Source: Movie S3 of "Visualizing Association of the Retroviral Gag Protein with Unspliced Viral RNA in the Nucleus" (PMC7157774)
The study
The authors image the Gag protein of the retrovirus Rous sarcoma virus together with viral RNA in cultured cells, to ask where in the cell the two are found together.

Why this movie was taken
It is a short excerpt of a live-cell confocal time-lapse of a transfected QT6 quail fibroblast expressing wild-type Gag-CFP, viral RNA carrying 24 MS2 stem-loops (spliced and unspliced), the RNA-binding reporter NES1-YFP-MS2-NLS and Sun1-mCherry. Blue is Sun1-mCherry, marking the inner nuclear envelope; the thin grey line outlines the nucleus. The Gag and RNA signals are not shown themselves: white spheres are spots generated in Imaris wherever the two signals overlapped. A white circle marks the region of interest. Single panel, single confocal slice, so objects leaving the plane are not seen. Frames were taken about every 2 s; the caption calls the excerpt 0 to 6 s, while the printed clock reads 0:02:08 to 0:02:11 in the first and last usable frames. Scale bar 3 µm.

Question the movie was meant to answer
Where are the Gag-RNA overlap spots relative to the nuclear envelope, and does the position of the circled spot change over time?

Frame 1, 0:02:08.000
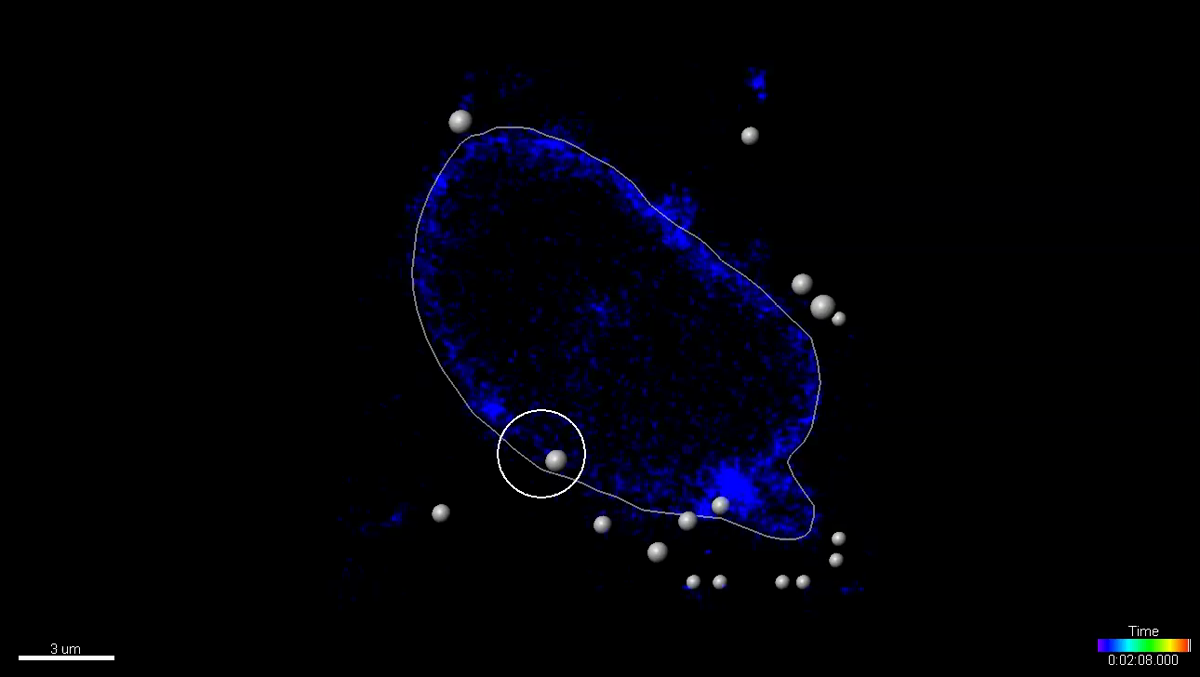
Rous sarcoma virus Gag, the structural protein that builds new virions, must select unspliced viral RNA as genome. From earlier work, Gag shuttles through the nucleus: import signals in its MA and NC domains bring it in, a p10 export signal takes it out through CRM1, and NC binds the RNA packaging signal. Assembly finishes at the plasma membrane. The open question is whether Gag first meets RNA in the cytoplasm, or already in the nucleus and leaves with it through nuclear pores. Here the MS2 loops tag spliced and unspliced RNA alike, so a spot means Gag overlaps viral RNA, probably but not provably genome.

At this moment most Gag-RNA overlaps lie outside the nucleus. The imaged field ends only a few micrometres beyond it, and in the paired movie of the same cell and moments several of these overlaps sit on the Gag-rich cell margin, where virions assemble. The circled complex lies inside the nuclear outline, its centre about 0.4 µm from it. Sun1 is weak and diffuse here and runs about 0.5 µm inside the outline, so the complex may already be level with the membrane. A second overlap lies inside beside a dense Sun1 patch, on a large RNA accumulation where Gag is weaker, and a neighbour straddles the border.

The circled complex could be a nuclear complex approaching a pore, one tethered there, or one recently imported. One slice cannot exclude a complex above or below a sloping envelope, and one frame gives no direction.

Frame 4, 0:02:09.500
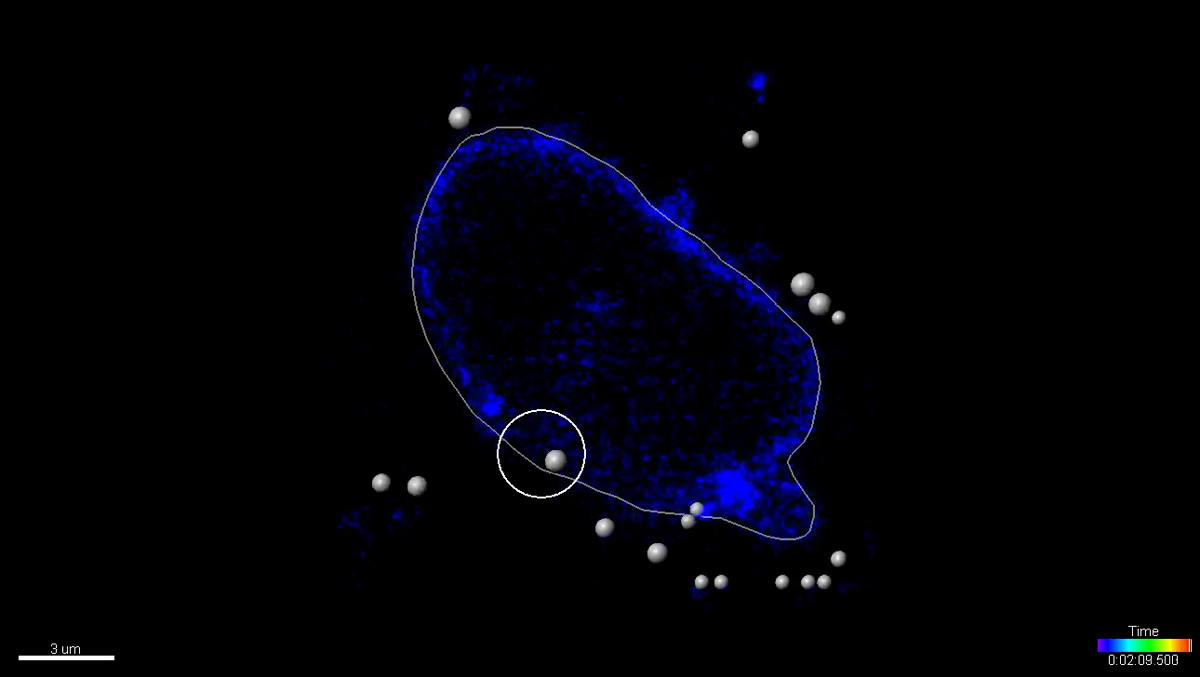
The circled Gag-RNA complex stays where it was, about 0.4 µm inside the outline, with no measurable displacement (under 0.05 µm) across one imaging interval, about 2 s by the caption. Large mRNPs tracked in insect nuclei have diffusion coefficients of about 0.08 to 2 µm²/s (PMC2909143), so even the slowest of them would typically wander the better part of a micrometre in that time. Confinement is therefore likely, perhaps by chromatin, the lamina or a pore's nuclear basket, although two positions alone cannot rule out chance. In other cells, mRNPs dock at pores before export, and the whole passage ranges from milliseconds to several seconds (PMC4159864). Docking is not shown here, and the diffuse Sun1 along this flank leaves open how far the complex is from the membrane.

Other overlaps did change. The complex beside the dense Sun1 patch is no longer marked there, and a smaller one lies about 0.75 µm away, next to the border-straddling complex. In the cytoplasm, two spots replace one, the nearer about 1.1 µm away. These could be moving particles, or complexes entering and leaving the slice or the overlap threshold, so identities are uncertain.

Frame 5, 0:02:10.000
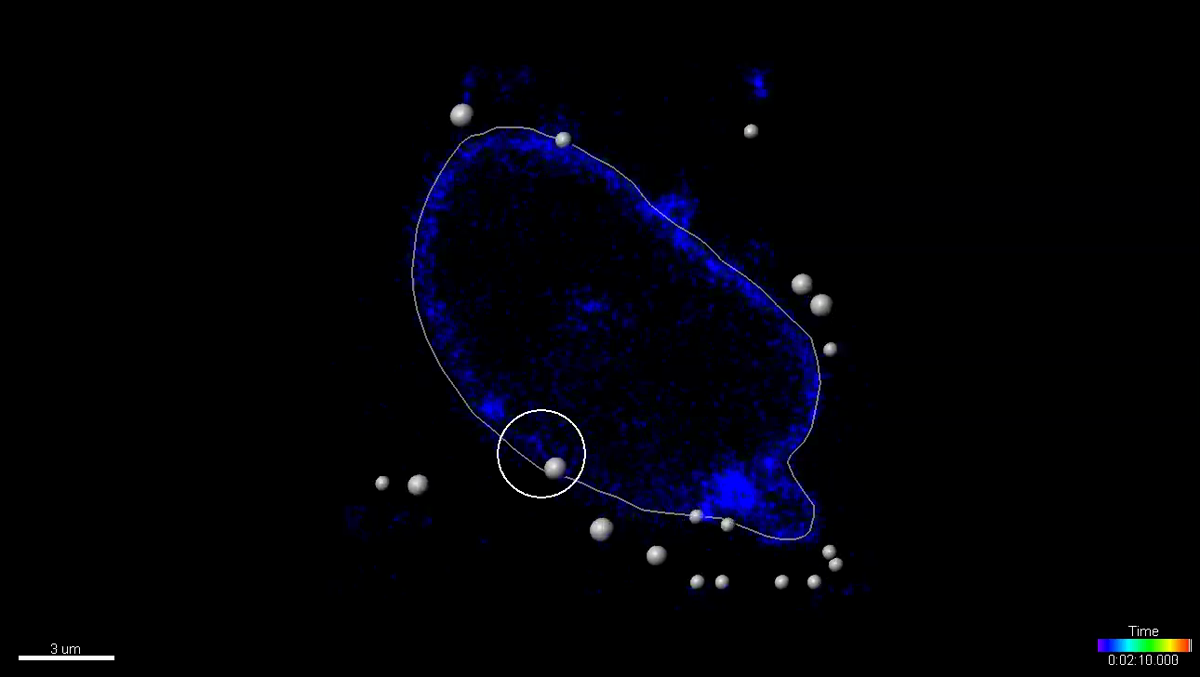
The circled Gag-RNA complex has moved toward the outer side of the nuclear border. Its centre shifted about 0.25 µm outward in one interval (about 2 s) and lies just under 0.2 µm inside the outline, so the marker overlaps the border. The nearby Sun1 patch moved less than 0.1 µm and the larger cytoplasmic complexes about 0.1 µm or less, so nuclear drift is an unlikely cause. Any confinement was therefore brief or loose.

A step this size is within reach of diffusion for a large RNP, so it need not be directed. The complex may be docking at a pore, where CRM1 bound to Gag's p10 signal could carry it out. However, pores are unlabelled and the distance is near the resolution limit. Sun1 here peaks about 0.5 µm inside the outline, so the membrane may lie inward of the drawn border and the complex could already be on its cytoplasmic face. Neither docking nor crossing can be read from one step.

Elsewhere, two small complexes lie on the border beside the dense Sun1 patch, and another appears on the envelope at the opposite side. In the paired movie, this last one and one of the two sit on large RNA accumulations where Gag is weak, so they are less secure as Gag-RNA complexes. Their origins are unclear, so the direction of any transport there cannot be read.

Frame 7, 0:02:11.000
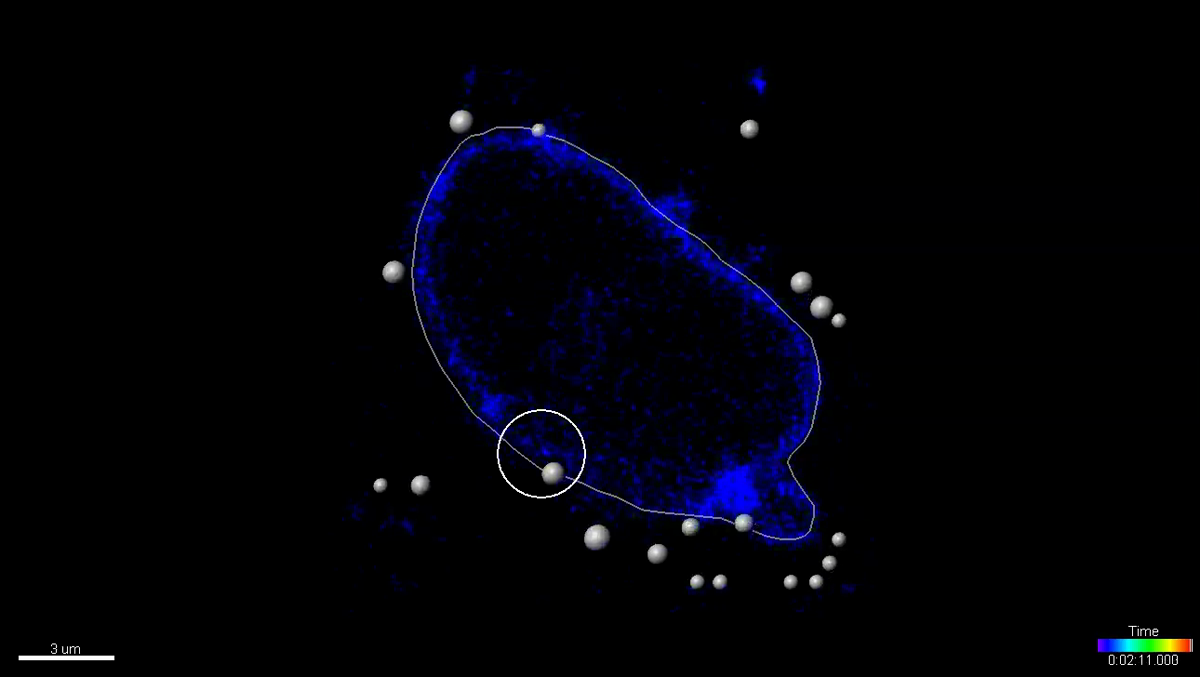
The circled Gag-RNA complex now lies on the drawn nuclear border: its centre moved a further 0.15 to 0.2 µm outward in the last interval (about 2 s). Gag and RNA still overlap there, so across the excerpt the pair went from about 0.4 µm inside the outline to the outline together. That fits a complex formed or held in the nucleus and now at a pore, perhaps leaving by CRM1-driven export. In other cells, mRNP export takes milliseconds to several seconds and most encounters with a pore fail (PMC4159864), so this moment could be docking, slow passage or a failed attempt.

Crossing is not shown. A nearby cytoplasmic complex shifted about 0.3 µm, so random motion is enough. The membrane is also uncertain by as much as the whole movement: along this flank Sun1 peaks about 0.5 µm inside the outline, and in the paired movie the cytoplasmic RNA-reporter haze reaches inward almost to that band. Relative to Sun1, the complex began at the envelope and now lies on its outer side.

Beside the dense Sun1 patch, one complex now lies about 0.4 µm outside the border and another remains on it. If the first is the earlier border complex, it moved outward, but its identity is unproven. The overlap on the opposite envelope now lies about 0.8 µm further along it, and a new one appears about 0.6 µm outside the nucleus on the side flank; these too may be different particles.

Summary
RSV Gag must select unspliced viral RNA as genome. Gag is known to shuttle through the nucleus, using its own import signals and a CRM1-dependent export signal, so it could pick up RNA there. In this excerpt most Gag-RNA overlaps are outside the nucleus, some of them at the cell margin, with a few inside or on the nuclear border. The circled complex lies about 0.4 µm inside the outline at the first two time points, just under 0.2 µm inside at the third, and on the outline at the fourth. Gag and RNA overlap there throughout, and the paired movie shows both signals bright at this spot each time. This fits a nuclear complex reaching the envelope together, perhaps at a pore.

The time points are about 2 s apart by the caption. The printed clock runs at half that rate and advances while an image is repeated, so it should not be used for speeds. The outline is the same in every frame, and along this flank Sun1 peaks about 0.5 µm inside it. The outward movement stands, but the start may be at the membrane rather than clearly inside the nucleus, and neither a firm pause nor directed transport is established.

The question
The movie answers partly. Most overlap spots lie outside the nucleus, but some lie just inside or on its outline in every frame. The circled spot does change position: it holds still for one interval, then shifts outward about 0.4 µm over the next two, ending on the outline. This supports Gag and viral RNA being together at the nuclear edge and moving outward, consistent with export. It does not show passage through a pore, CRM1 use or clear exit into the cytoplasm. A companion excerpt of what appears to be the same cell, captioned 58 to 64 s, shows a circled spot going from near the outline to about 0.5 µm outside it, but whether it is the same complex is unproven. One slice, marker-centre precision and uncertain membrane position leave random motion or an out-of-plane complex possible.

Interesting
1. No overlap appears deep in the nucleus; those inside hug the rim. The paired movie shows bright RNA-reporter foci deeper in, where Gag is near background, so tagged RNA or reporter collects there without detectable Gag. In infected cells, RSV transcription bursts and about 92% of nuclear Gag foci lay within 1 µm of the nuclear edge (PMC12421996), so the complexes may form near the rim. Moderate confidence. Test with 3D imaging, transcription-site labelling and CRM1 inhibition.

2. The circled complex reaches the border where Sun1 is weak, while others recur beside a dense Sun1 patch. Sun1 binds Nup153 and aids mRNA export (PMC5567243), yet the recurrence may owe more to RNA: a large RNA accumulation straddles the outline at that patch, and several overlaps there have only about a third of the circled complex's Gag signal. They could mark an export or transcription site, or a threshold effect. Low confidence. Test with labelled nucleoporins, endogenous Sun1 and single-label controls.

3. Two larger complexes, about 0.9 to 1 µm from the envelope opposite the circled site, barely move in all four time points. In the paired movie they sit in a Gag-rich band at the cell's edge, with no cell signal just beyond. They are therefore probably at the plasma membrane, where RSV Gag assembles, rather than tethered inside the cytoplasm. High confidence in their position, moderate in assembly as the cause. Test with a membrane marker and a Gag mutant that does not bind membrane.

